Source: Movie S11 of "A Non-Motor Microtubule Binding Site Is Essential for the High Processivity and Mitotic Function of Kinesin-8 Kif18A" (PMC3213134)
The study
The authors ask which parts of Kif18A, a motor protein that acts in mitosis, matter for where it goes on spindle microtubules and for its function. They use truncated versions in HeLa cells and purified proteins in vitro.

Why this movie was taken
It is part of the single-molecule experiments comparing full-length Kif18A with a version lacking the C-terminal tail (residues 1-777). This one is the full-length protein. No cells are filmed: purified His-Kif18A-GFP, made in insect cells, is added at subnanomolar concentration with ATP (1 mM in the methods) to stabilised microtubules of rhodamine-labelled pig tubulin fixed to the chamber surface by antibodies. TIRF microscopy, 488 nm, at 28 °C; bright spots report GFP. Single greyscale panel. The microtubule is not marked, its polarity is not labelled, and the large bright spot at the left is not identified. Taken at 1 frame per second (150 ms exposure in the methods), playback 20x real time. The file has 601 frames but only about 301 distinct ones, so the total real time is unsure. No clock or scale bar.

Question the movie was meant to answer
How do single full-length Kif18A molecules behave on a microtubule: do they move, and if so in what direction and how far?

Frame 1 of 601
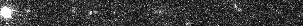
Kif18A is a dimeric kinesin-8 whose motor heads use ATP hydrolysis to step along the microtubule lattice. In mitotic cells it is known to gather near the plus ends of kinetochore microtubules, where it dampens chromosome oscillations and helps chromosomes align. To get there a motor must land, walk toward the plus end and stay bound long enough to arrive; the C-terminal tail, present in this full-length protein, is suspected of helping it hold on. Here the system is cut down to purified Kif18A-GFP, ATP and a stabilised microtubule fixed to the glass, so its track does not grow or shrink and any directed travel must come from the motors.

At this moment a few motors appear to be bound, sparsely, as expected at subnanomolar concentration: several faint GFP spots lie roughly in line with one very bright spot, probably along the unlabelled microtubule. Other spots off that line may be motors stuck to the glass or on another filament. The bright spot must hold many GFPs, but it is saturated, so they cannot be counted. It could be motors accumulated at a plus end or simply a stuck aggregate. A single frame shows binding, not movement; spots travelling repeatedly toward it and stopping there would favour the plus end.

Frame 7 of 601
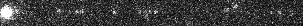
Kif18A motors are now walking along the microtubule, all in the same direction: toward the very bright spot. Two neighbouring GFP spots on the line advance in successive images and keep roughly their spacing, another closes in to the edge of the bright spot without clearly having joined it, and one in the far half of the track steps away from a fixed spot beside it. Diffusion along the lattice would send spots back and forth, so steady one-way advance points to ATP-driven stepping. The similar advances suggest that each motor sets its own comparable pace on a shared track.

Because Kif18A is known to be plus-end directed, the bright spot probably lies at or toward the plus end and may hold accumulated motors, though an aggregate there is not excluded. Not every bound protein moves: one spot on the line stays put, perhaps an inactive or stuck motor, and one just off the line in the far half also stays, as expected for protein on the glass. The interval is too short to give run lengths.

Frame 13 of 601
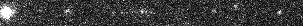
Kif18A motors keep walking toward the very bright spot without reversing, at similar rates even when far apart on the track. One of the motors nearer the bright spot and another much farther along, now well clear of the fixed protein beside the line, each advance by nearly equal amounts in every new image, about 1.5% of the visible line. Pace therefore seems set by each motor's own ATP cycle, not by its position on this stabilised track.

The motor that had come up to the edge of the bright spot is no longer seen apart from it, and the one now leading becomes too faint to follow with confidence, so arrival, detachment and bleaching cannot be told apart. Two spots on the line stay put. The farthest looks brighter, probably because a faint walker approaching from behind has caught up with it, though noise could do the same. Crowding in the middle group hides individual paths. The distances followed so far are only minimum run lengths.

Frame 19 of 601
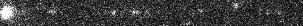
Kif18A motors continue their one-way, ATP-driven walk toward the very bright spot, and one now appears to pass an obstacle. At the far end of the track, a walker emerges ahead of the fixed GFP spot and draws away, while the fixed spot stays behind, dimmer. This supports my guess that a moving motor had caught up with it; probably the motor switched protofilament or the fixed protein lay off its path.

The motor nearest the bright spot and the one farther along advance in every new image without reversing, the former slightly faster. The crowded middle group moves only about half as far, so I should soften my claim of a uniform pace: neighbours may slow these motors, though overlapping spots could blur the measurement. The other fixed spot flickers in place, and a spot that appears briefly ahead of the far walker could be a short binding event or noise. No followed motor has yet arrived, so run lengths remain minimums.

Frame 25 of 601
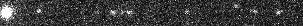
Kif18A motors across the whole track continue their one-way walk, with no reversal, and the isolated ones keep nearly the same pace. The motor nearest the very bright spot, the one beyond the middle group, and the far-end walker that emerged past the fixed protein cover almost equal distances. That continued run by the far-end walker shows it is a moving motor and supports passage past the fixed protein.

The crowded middle group now resolves into at least two walkers. A fainter one steps ahead at close to the ordinary pace, while the brightest hardly moves for two images and then goes on. Its slow progress therefore looks like a real, local hesitation. A neighbour in the way, a brief pause in its own cycle, or two overlapping motors could each produce it, and the faint signals do not choose between them.

The fixed protein at the far end nearly vanishes, then brightens in place. GFP blinking or another motor catching up could explain this, so brightness alone is poor evidence for joining. The leading motor has not reached the bright spot, so its run length remains a minimum.

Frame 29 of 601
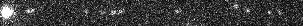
A second Kif18A motor walks past the fixed protein at the far end of the track. The GFP spot that brightened there has split: one part steps steadily toward the very bright spot, while the other stays in place. The brightening was therefore probably a motor catching up, not blinking. Two such passages suggest the fixed protein does not block the track, probably because the walkers use other protofilaments or the protein lies beside the microtubule.

The remaining motors keep stepping the same way without reversing. In the middle group the motor that had hesitated moves on at the ordinary pace, so its slowing was temporary, and it now closes on a protein bound in place on the line. At least one faint walker leads the group beyond that protein. Pairing of the faintest spots remains uncertain.

The motor nearest the bright spot closes in but has not arrived. Its signal is elongated, perhaps two motors close together or just noise, so arrival at a plus end is still untested.

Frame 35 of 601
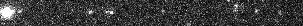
Kif18A motors now come up to the edge of the very bright spot after long one-way walks. The nearest motor has stepped almost to it. The elongated signal there earlier briefly resolved as two parts, so it was probably two motors; only one is clear now, and its partner may have entered the glare, detached or bleached. Accumulation at a plus end therefore remains plausible but unproven.

Behind it, the isolated walker and both far-end walkers keep similar paces. One far-end motor draws level with the fixed protein beside the line, and the two remain separate side by side, which suggests that this protein lies off the track, on the glass.

In the middle group, a faint motor brightens as it walks. Farther back, the brightest motor catches the protein bound in place on the line and begins to emerge on its far side, toward the bright spot, while the bound one stays. This is a passage on the track itself, or very close to it, and suggests that a walking Kif18A need not stop behind a stationary one, although the two signals overlap while they meet.

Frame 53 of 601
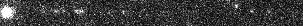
Kif18A motors keep walking one way toward the very bright spot, while one motor at the far end stops on the track. That walker, which had earlier passed the fixed far-end protein, advances a little and then holds one place for about eight images (roughly 8 s), so it is probably paused on the lattice or caught on the surface. The motor ahead of it passes the off-track protein and then fades out mid-track, through detachment or bleaching. Another faint walker may be starting out behind.

The isolated walker remains the clearest case, advancing about an eighth of the visible line since the last note without reversing. The middle motors ahead of it go somewhat more slowly and leave behind a dim spot, the protein bound on the line that one of them passed. This protein has crept very slightly in the motors' direction since the start, while the fixed far-end one has not, so it may be a barely active motor on the lattice.

The motor nearest the bright spot lingers at its edge for a couple of images and is lost: it may have entered the glare, detached or bleached. Plus-end accumulation remains untested.

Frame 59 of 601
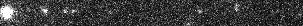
Kif18A motors along the whole track keep stepping toward the very bright spot without reversing, and the halted far-end motor is moving again. After its stop of several seconds it resumes at the ordinary pace and comes level beside the off-track protein. The halt was therefore a reversible pause: the motor stayed bound and kept its ability to step, rather than being permanently stuck.

The leader, the front motor of the middle pair and the isolated walker, dimmer now and well behind them, cover nearly equal distances, the isolated one if anything slightly farther. It walks through the place where the bound protein had been, which is no longer visible there, by detachment or bleaching.

The middle pair spreads slightly as its rear motor lags, perhaps from independent stepping, though the gap is near the localisation error. A bright GFP spot newly present mid-track is probably a motor landing from solution, showing that runs can start partway along. Another spot appears just once ahead of the leader, too briefly to count as a run. No motor reaches the bright spot.

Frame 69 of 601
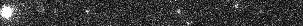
Kif18A motors keep walking one way, but the leading run now ends before the very bright spot. The leader, the brightest walker, takes another step and is then gone with clear track still ahead of it. Detachment fits such an abrupt loss, though bleaching is possible, and either way this motor did not visibly add to the bright spot.

The mid-track motor that I took for a fresh landing walks steadily, covering almost the same distance as the formerly dim walker far ahead of it. This supports landing followed directly by a run. In the middle pair, the rear motor lags until the gap nearly doubles, now well beyond localisation error, so pace does differ between neighbours; the front one also fades.

At the far end, a motor seems to emerge past the off-track protein at the expected pace, but appears only once before being lost. A very faint spot behind that protein advances like a walker, perhaps a new run.

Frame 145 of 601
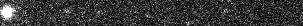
Kif18A motors keep landing and making long one-way runs, and several now walk right up to the very bright spot. Two arrive a few images apart; one is the isolated walker followed since the first image, which has crossed nearly three quarters of the visible line. A GFP spot then stays at the edge of the glare for about ten images (roughly 10 s) before it is lost. At least one motor therefore dwelt there, as expected if it ran out of track or met others ahead; release, bleaching and a move into the glare could each end the wait. A faster motor arrives later and is not seen again. Repeated arrivals favour a track end there, probably the plus end.

The motor that landed mid-track crosses well over a third of the visible line without reversing, but slows to about two-thirds of its earlier pace toward the end of this interval. Others move roughly one and a half times as fast, so one uniform pace is too simple. A new far-end walker also advances steadily.

A protein fixed just beside the line mid-track, faint before, now stands out, and walkers pass it. The off-track protein at the far end disappears within a few images without moving, consistent with bleaching or release from the glass.

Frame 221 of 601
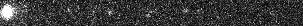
Kif18A motors are showing how far one run can go. The motor seen to land mid-track now reaches the edge of the very bright spot after crossing about 60% of the visible line, and a faster one from the far end reaches it almost together, after about 80%. The two form a brief bright extension of the spot that is soon gone. A third walker crosses well over a third of the line in this interval alone, passing the fixed mid-track protein, and is still bound. Such persistence on a stabilised track fits a motor that holds on firmly between ATP-driven steps, though this movie alone cannot credit the tail.

Pace differs widely. A motor behind the third walker covers about 1.3 times as much ground over the same period, while one ahead of it creeps toward the bright spot at little more than a third of its pace. A faint, faster motor appears to go past the slow one. This slow motor is still directed, so it is walking poorly and not diffusing.

The converging arrivals add to the case for a track end, but entry into the glare, release and bleaching still look alike. The off-line spot beyond the middle disappears without moving, consistent with bleaching or release from the glass.

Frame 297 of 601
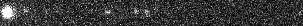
A single Kif18A motor completes a run along almost the whole visible track. It entered near the far end, has been followed image by image for about 86 images (roughly 86 s) over nearly 90% of the line without a sustained reversal, and is lost at the edge of the very bright spot. This strengthens the case for a track end there, though capture, release and bleaching remain indistinguishable.

On its way it overtakes the slow motor. The two spots close up, merge for a few images and separate again in the opposite order, each keeping its own pace. The walker therefore does not wait behind the slower motor, probably because they use different protofilaments. A second fast motor appears to pass the slow one later.

Fresh motors follow. Of two clear walkers mid-track, the rear one moves about a third faster and passes the fixed protein, narrowing the gap. That protein dims almost to nothing and then brightens in place, by blinking or with a walker alongside. At the far end a slow motor vanishes just as a spot appears slightly behind it and walks on at a similar pace: a brief backward slip, as reported for the yeast kinesin-8 Kip3 (PMC8044202), or one motor replaced by another.

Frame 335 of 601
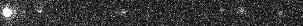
Kif18A motors keep walking one way at different speeds, and here one catches another. Of the two mid-track walkers, the rear one covers about 1.4 times as much ground, crossing more than a quarter of the visible line, so their gap shrinks steadily until they are almost side by side and finally merge into one spot. The follower shows no obvious slowing until they are close, so probably each motor's own stepping sets its pace, though overlap hides any collision.

The slow motor overtaken earlier finally reaches the edge of the very bright spot, having crossed about a third of the line in some 85 images. Slow pace thus did not mean weak attachment. The bright spot itself abruptly loses about a sixth of its recorded light within a few images while the rest of the field is unchanged, so part of its protein probably left or bleached; saturation means the true loss may be larger.

New motors replenish the track. A far-end walker advances about a fifth of the line, and another, first seen faintly behind the fixed mid-track protein, walks past it. The fixed protein fades almost completely, by blinking, bleaching or release. Other faint spots near the bright spot cannot be paired reliably.

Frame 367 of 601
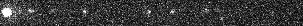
Kif18A motors continue their one-way runs, and the two that merged walk on as one spot to the edge of the very bright spot, where it is lost. The shared spot is at first brighter than either motor was alone, which favours two overlapping motors over loss of one. They are not seen to separate again, so whether the faster one got ahead cannot be told. Their arrival is another one consistent with a track end, but capture, release and bleaching still look alike.

Farther back, three walkers each cross nearly a quarter of the visible line without reversing, keeping roughly their spacing. The middle one runs through a crowded stretch where another motor appears to pause or move slowly, so its identity there is less certain. Most motors thus share a similar stepping rate, with some slower exceptions.

Another walker becomes clear mid-track and steps steadily on, either a new landing or a faint motor seen again, and the motor that had walked past the fixed mid-track protein goes on toward the bright spot with fainter ones ahead of it.

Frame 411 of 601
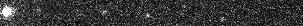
Kif18A motors keep stepping toward the very bright spot, but several runs now end partway along the track. The foremost of the three spaced walkers, the middle one, and the clear motor ahead of them all disappear within a few images of each other at separate points, two of them while still bright. Other motors stay clearly detectable over the same images, so a general loss of detection does not explain this. Each probably detached or bleached, and the near coincidence may be chance.

The rearmost of the three walks on alone without reversing, crossing about a third of the visible line in this interval to just ahead of mid-track. Other motors ahead of it move in, and one reaches the edge of the bright spot. Another shows brightly nearer the bright spot for a few images, advances at an ordinary or slightly slower pace, and is lost abruptly. Full-length motors can therefore lose contact, or their GFP, before the end, even though many go all the way.

The fixed mid-track protein beside the line returns repeatedly in the same place, so its earlier fading was probably blinking. A protein below the far half of the line also stays in place, probably stuck to the glass.

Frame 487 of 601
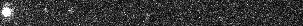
Kif18A motors continue their one-way walk toward the very bright spot, but traffic is now sparse. The motor near mid-track in my last note covers a little over a tenth of the visible line more and then disappears while still clear, by detachment or bleaching. Counted from the far end, it stayed attached for nearly three quarters of the line. A second motor, first clear beside the fixed mid-track protein, walks for about a quarter of the line at roughly two-thirds that pace. Its path has one small backward offset between two images, a brief slip or one motor replaced by another, after which it goes on as before.

Close to the bright spot, motors appear repeatedly and step inward, but most can be followed only for short stretches, and gaps leave their fate unclear. The bright spot does not grow; it is about a third dimmer than at the start, so loss or bleaching there outweighs any visible accumulation, although saturation would hide modest gains.

The fixed mid-track protein again flickers in place, supporting blinking, and so does the one stuck below the far half of the line. Behind mid-track no clear walker follows, probably because fewer motors land in this period, since those ahead are still seen well.

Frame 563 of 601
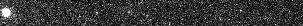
Fresh Kif18A motors repopulate the far part of the track, and one probably overtakes another. Two closely spaced walkers appear there, a faint one behind a brighter one, merge into a single elongated GFP signal, then separate again, after which the rear one is soon lost. Steady paces fit best if they have exchanged places, the rear motor covering about 1.4 times as much ground; otherwise both would have to change speed while together. This supports lasting differences in pace and passage on separate protofilaments, though the motors look alike while overlapped. If the faster one is the spot now just past mid-track, it has walked over two fifths of the visible line.

Two motors in turn walk to the edge of the very bright spot and are lost: further probable arrivals, their fate hidden by saturation. Ahead of mid-track a new protein binds and stays put on the line, and a walker coming up from behind reaches it, passes and goes on at its earlier pace. Bound protein on or right beside the track thus does not stop a walking motor.

The sparse traffic behind mid-track in my last note was temporary, so motors in solution evidently still land.

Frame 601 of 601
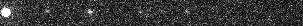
Kif18A motors keep walking one way to the end of the movie. The motor just ahead of mid-track reaches the protein bound in place on the line, merges with it briefly and walks on beyond, covering more than a quarter of the visible line here and about 70% since it first became clear near the far end, if the motor I judged to have overtaken is the same one. A second walker, first clear at mid-track, follows at a similar pace and reaches the same bound protein at the end. A far-end motor may have gone about a third of the line, somewhat faster, but faint intermediate positions make its identity tentative. Behind it another motor becomes clear, probably a recent landing. The fixed mid-track protein still flickers in place. No arrival at the very bright spot is certain.

Across the movie, single full-length motors make long, directed runs with no sustained reversal, some from near the far end to the bright spot, as ATP-driven stepping with firm attachment predicts. Because the glare hides run ends and the track may extend beyond the view, these lengths are minimums. Known kinesin-8 polarity makes the bright spot probably the plus-end side, but an unmarked microtubule cannot prove it, and the tail's role needs the truncated motor for comparison.

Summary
Kif18A is a kinesin-8 whose paired motor heads convert ATP hydrolysis into steps along a microtubule. On this stabilised, fixed track, full-length motors land from solution, walk steadily toward the very bright spot, and disappear by reaching its glare or, less often, partway along by detaching or bleaching. If each distinct image is one second, frame number divided by two gives approximate seconds, about five minutes in all.

One-way walking is clear by frame 7 (about 3 s). Motors pass proteins fixed on or beside the line by frames 19–41 (10–20 s); one motor halts for about 8 s and then walks on (frames 37–59). A probable landing followed directly by a run starts at frame 59 (30 s). Two motors arrive at the bright spot's edge near frame 97, and a motor dwells there for about 10 s. One motor walks nearly 90% of the visible line (frames 107–279, 53–139 s) and overtakes a slow one on the way (frames 229–251). The bright spot dims abruptly near frame 317. Traffic behind mid-track thins by frame 487 (about 245 s), then recovers and continues to the end.

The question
The movie answers this largely. Single full-length motors move, in one direction, all toward the bright spot, with no sustained reversal; even the slowest creeps the same way. This is directed stepping, not diffusion. Known kinesin-8 polarity, repeated arrivals and dwelling at the edge make that probably the plus end, but the microtubule is unmarked.

Runs are long: several continuous ones cover about 60, 70, 80 and nearly 90% of the visible line (frames 59–181, 1–99, 67–183 and 107–279). Without a scale bar, and with bleaching and glare hiding run ends, these are minimum, relative distances. In the paper's companion movie of the 1-777 motor, runs that can be followed clearly are mostly shorter, up to about a quarter of its line. That agrees with a tail that helps the motor hold on, as found for the frog Kif18A (PMC5399559), but two movies with different signal do not measure it.

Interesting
1. Motors differ in pace about fourfold, from 0.4 to 1.6% of the line per image, and the slow one still reaches the bright spot. A fast motor clearly overtakes it (frames 229–251); another overtaking is probable (frames 513–539). Molecules may differ in activity or in the protofilament they follow. The speed differences and the first overtaking are well supported, their cause is not. Motors labelled in two colours and imaged faster would test it.

2. Walkers pass bound proteins on or beside the line (frames 25–41, 529–539 and 577–583). KIF18A's long neck linker is known to help it get past obstacles, perhaps by changing protofilament (PMC6337737), but some of these proteins may sit on the glass. Passage is well supported, side-stepping is a guess. Labelled, inactive kinesin on visible, polarity-marked microtubules, with precise tracking of sideways position, would separate these.

3. Motors reach the bright spot, and at least once dwell beside it (frames 95–115), yet it does not grow; it ends about a third dimmer, partly through one abrupt loss. They may let go soon after arriving, or saturation and bleaching may hide accumulation; the spot could even be an aggregate. Confidence is low. Unsaturated imaging of a marked plus end, photobleaching-step counts and fluorescence recovery after bleaching would measure how long motors stay.

